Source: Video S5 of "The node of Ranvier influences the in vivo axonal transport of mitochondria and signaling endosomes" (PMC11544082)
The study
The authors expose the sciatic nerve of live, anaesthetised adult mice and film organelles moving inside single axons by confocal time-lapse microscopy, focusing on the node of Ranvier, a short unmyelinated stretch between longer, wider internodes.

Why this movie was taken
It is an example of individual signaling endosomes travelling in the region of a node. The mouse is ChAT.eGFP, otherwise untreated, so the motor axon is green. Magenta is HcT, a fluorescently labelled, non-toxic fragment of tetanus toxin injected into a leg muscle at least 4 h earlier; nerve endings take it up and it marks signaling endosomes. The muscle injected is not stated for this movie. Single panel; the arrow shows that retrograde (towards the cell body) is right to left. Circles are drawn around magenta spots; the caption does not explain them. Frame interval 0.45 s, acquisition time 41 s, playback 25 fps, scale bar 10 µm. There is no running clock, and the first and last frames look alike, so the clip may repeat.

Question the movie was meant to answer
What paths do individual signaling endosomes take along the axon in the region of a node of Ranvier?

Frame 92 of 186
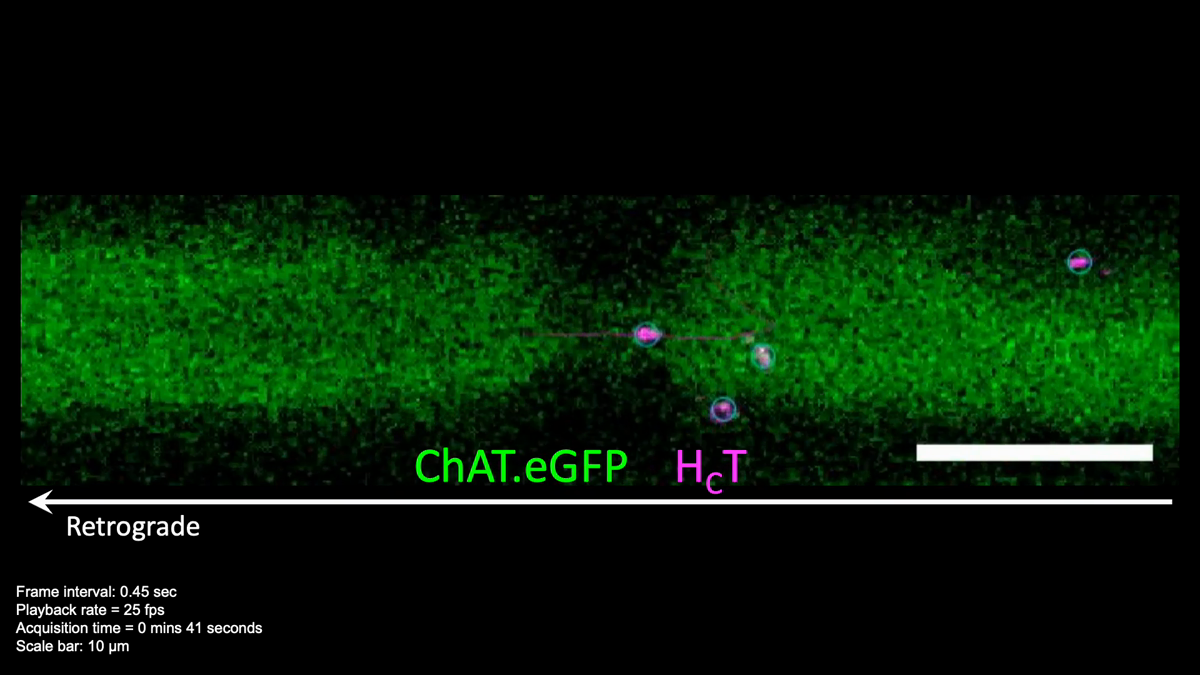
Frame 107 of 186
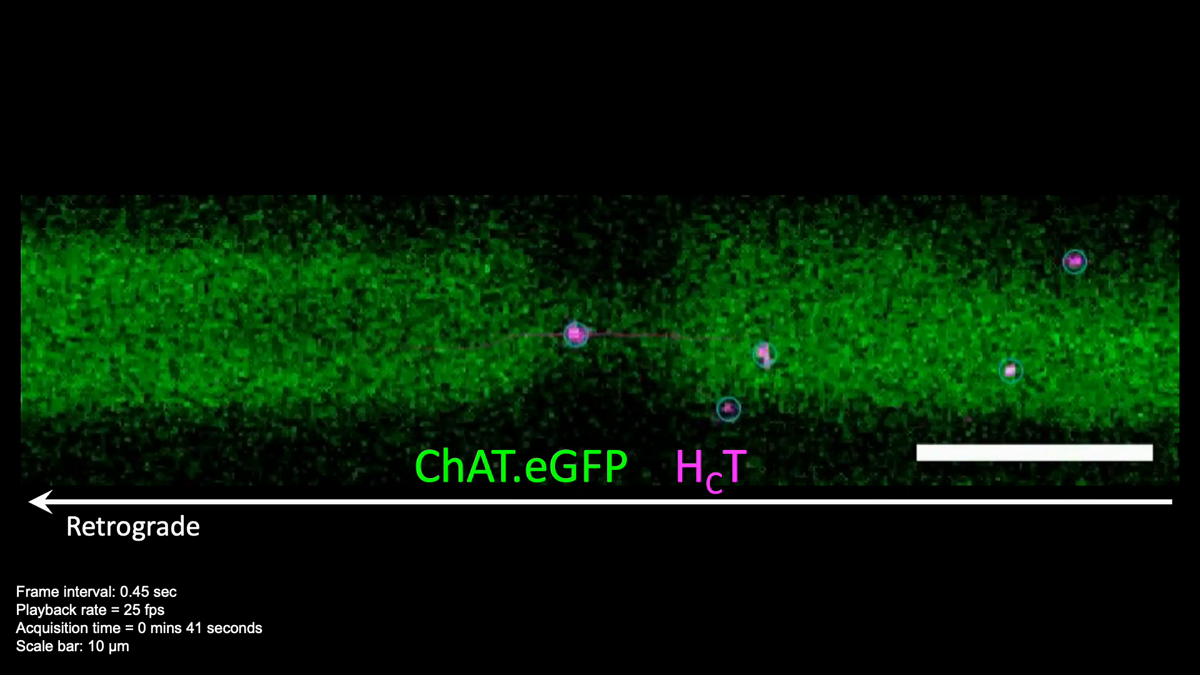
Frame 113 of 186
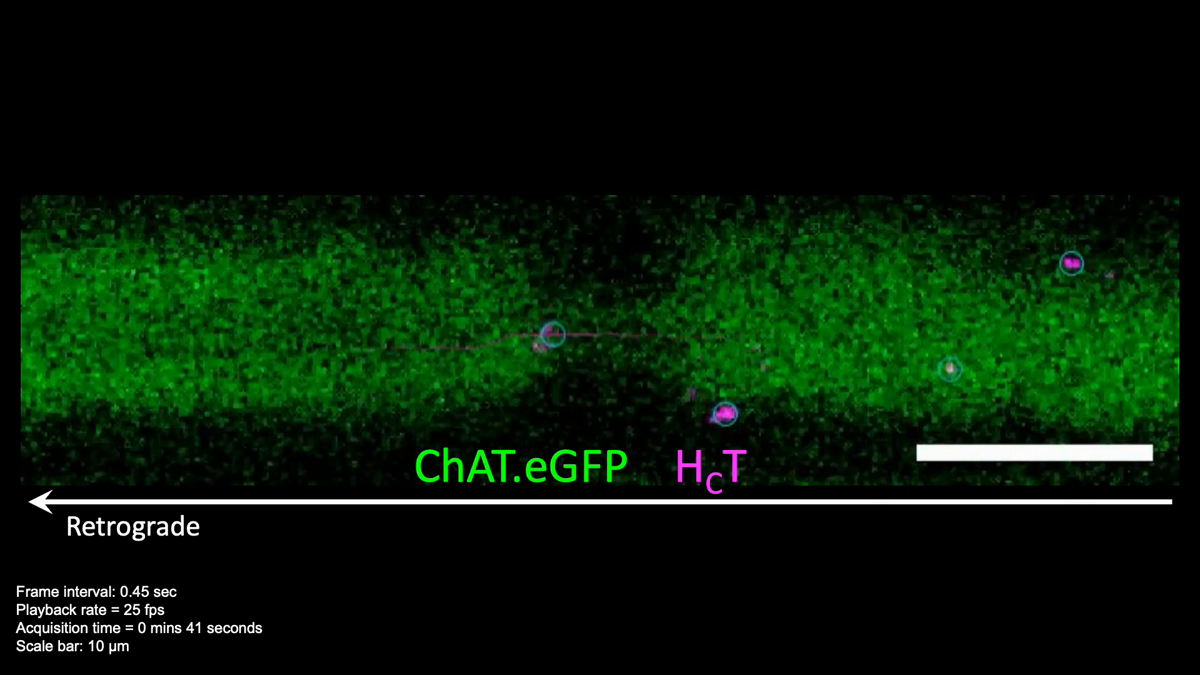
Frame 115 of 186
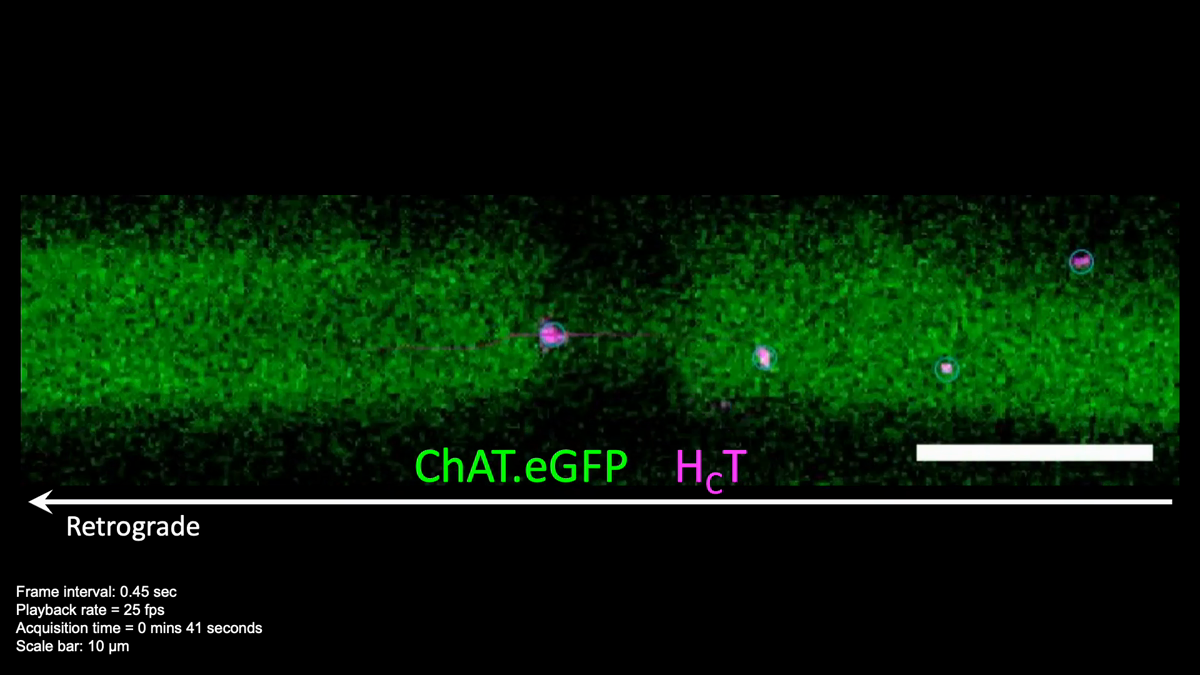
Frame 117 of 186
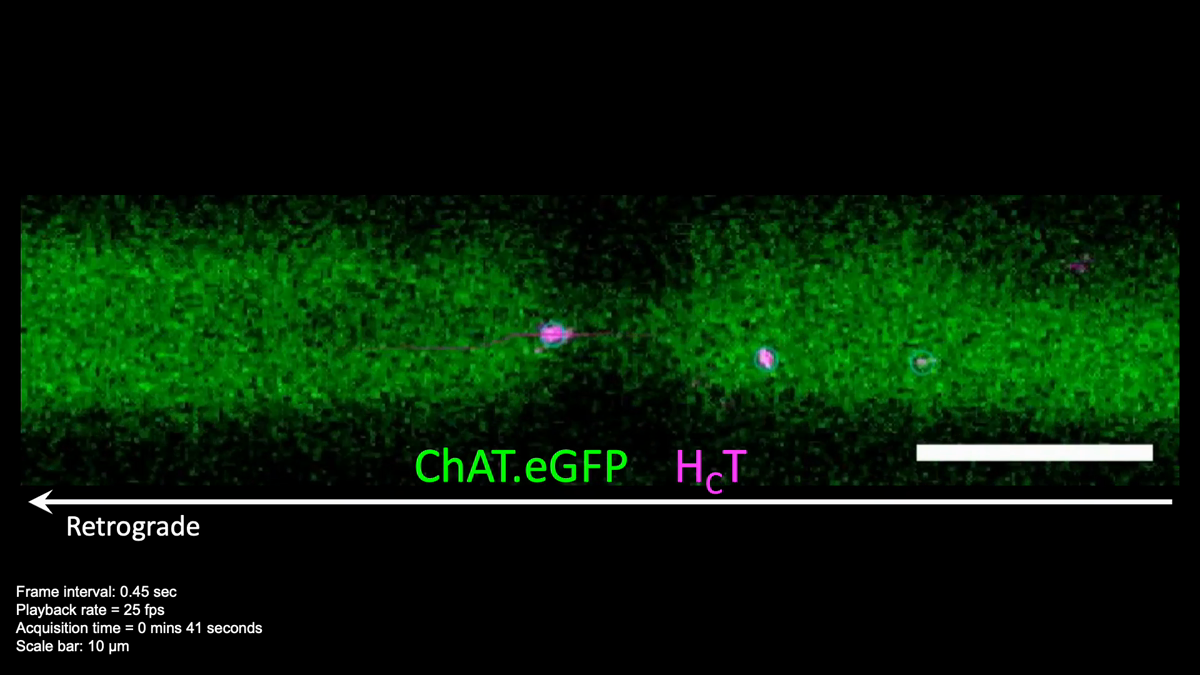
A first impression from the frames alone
Three carriers slow, reverse or halt at nearly the same axial position inside the neck. Seen in frames: I used the parked core endosome as an internal ruler, which largely cancels nerve drift. The second carrier halts and then turns back about 4.5-5 µm ahead of it (145-148). The fainter third carrier holds at about 4.6 µm (169-179). The first carrier's opening short step falls at about 4.3-4.9 µm (90-92). My notes said the stopping points differ. That holds for the later stalls, but not for this first one. Inference: a fixed local feature, such as an organelle, a cytoskeletal change or a microtubule end, could impose a common checkpoint at the neck entrance. The first carrier only slowed here, and the second later passed quickly (149-153), so any barrier would be leaky. Chance coincidence of ordinary pauses is possible.

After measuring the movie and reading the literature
Two carriers stall at the same nodal spot
In one living mouse nerve fibre, two of three tracked transport packages (not all three, as first thought) stalled at about the same place just muscle-side of the middle of a node, a zone where the paper already plots the most slowing and pausing, and a chance match cannot be ruled out.

Two tests that would decide the matter are missing: pauses were not compared with the axon's own nodal pause profile or with matched internodes, and nothing in the neck is labelled. The test that was run, random pause placement, does not support a checkpoint.

Axonal carriers labelled with tetanus fragment run from muscle to spinal cord and squeeze through nodes of Ranvier. The first reader proposed that three carriers meet a checkpoint at one node's muscle-side entrance.

Tracking the distinct images, 0.45 s apart, against a parked endosome that scatters by 0.12 µm, I find two of three carriers at the site. The second stops at 4.5-5.1 µm, retreats 1.24 µm, returns to 4.8 and jumps on. The third arrives and stays at 4.6-5.0 µm for 3.6 s, until the clip ends. The first does not stop: it arrives at 2.1 µm/s and leaves at 1.1-1.4. Its supposed short step came from stills only one acquired frame apart, though it did halve its speed just beyond.

The two stalls average 4.81 and 4.79 µm; counting the retreat image, the gap is 0.17 µm. Chance gives such a match in 6-49% of simulations, depending on tolerance and on which pauses count. The carriers lie 0.76 µm apart across a neck about 2.5 µm wide, which argues against one microtubule end but not against a broader feature. The second carrier stalls longer further on, the first near 9 µm, and stalls also occur in the distal internode.

The site is about 1.7 µm distal of the neck centre, where the authors' pooled data show lowest speed and most pausing (Fig 5A; Fig S3A), close to their distal accumulation (Fig 2). In the one comparable movie, Video S4, four of eight pause episodes near the node lie in the distal half of the neck, plausibly from two carriers. Two coincide at +3.1 µm, which favours a fixed stop; the others are spread from -2.65 to +5 µm.

What is seen is two stalls and a reversal in one axon. The best reading is ordinary nodal pausing, which the paper reports, with cytoskeletal bottlenecks and anchoring hotspots suggested as causes. Leaky fixed stops are known for worm vesicles at microtubule ends (PMC7873188). What is left as new, a sub-micron stop shared by two of three carriers, is possible but unproven.

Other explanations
(1) A fixed, leaky axial feature (ER, paranode edge, cytoskeletal change): about 12%. For: the AGAINST items above. Against: 2 of 3 carriers only; C1 does not stop; stalls lie 0.76 µm apart across a neck about 2.5 µm wide, so the feature must span part of it. Untested: no label.
(2) One shared microtubule end: about 3%. Against: different lateral tracks. Leaky stops at microtubule ends are known in worms (PMC7873188).
(3) A parked mitochondrion: about 3%. Against: average Mito.CFP is lowest within about 2 µm of the centre (Fig 2B,D). Not excluded in this axon.
(4) Drift, scan distortion or nerve compression: under 2%. Ruler SD 0.12 µm against a 1.24 µm retreat.
(5) C3 is a stationary object rather than a carrier: against, it is seen arriving at 163-169; under 1%.
(6) C1's 'slowing' at 90-92 is a sampling artefact of the stills: nearly certain; this concerns one part of the observation only.

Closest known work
Nearest: PMC11544082 (source, opened): same experiment; pooled pausing peak just distal of the node centre. Left as new: only that 2 of 3 carriers in one axon stalled at one axial position, which chance can explain.
PMC7873188 (opened, passages): worm synaptic vesicle precursors pause at or pass fixed positions identified as microtubule ends, about 73% passing; reversals slightly more common there. Same leaky-stop behaviour; different cargo, animal, no node. It cites Yogev 2016 and Che 2016 (cargos slow crossing stationary organelles); neither opened.
PMC3876979 (opened, passages): mitochondria in live mouse nerve, no activity-driven nodal accumulation.
PMC9008462 (opened, passages): BDNF runs and pauses in cultured sensory axons, no node.
PMC7954336 (abstract opening only): neurofilaments move faster in the node.

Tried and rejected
Tests the claim needs. Run: registration to the parked spot (drift rejected); dwell against position (2 of 3 carriers); uniform-placement simulation (6-49%, does not support the claim). The simulation used pauses listed after viewing the tracks and omitted C1's one-step halt at 6.7, which would raise the chance; agreement finer than 0.1 µm was not simulated because ruler SD is 0.12 µm. Not run, no calls left: shuffle weighted by nodal pause profile, and matched internode stretches. Cannot be run: organelle or microtubule labels.
Limits: checks cropped too high and were not used. S4 was decoded every second file frame (304 rows assumed evenly spaced over 212 s), and its automatic map also flags parked spots. S1 and S3, fixed tissue, not opened.

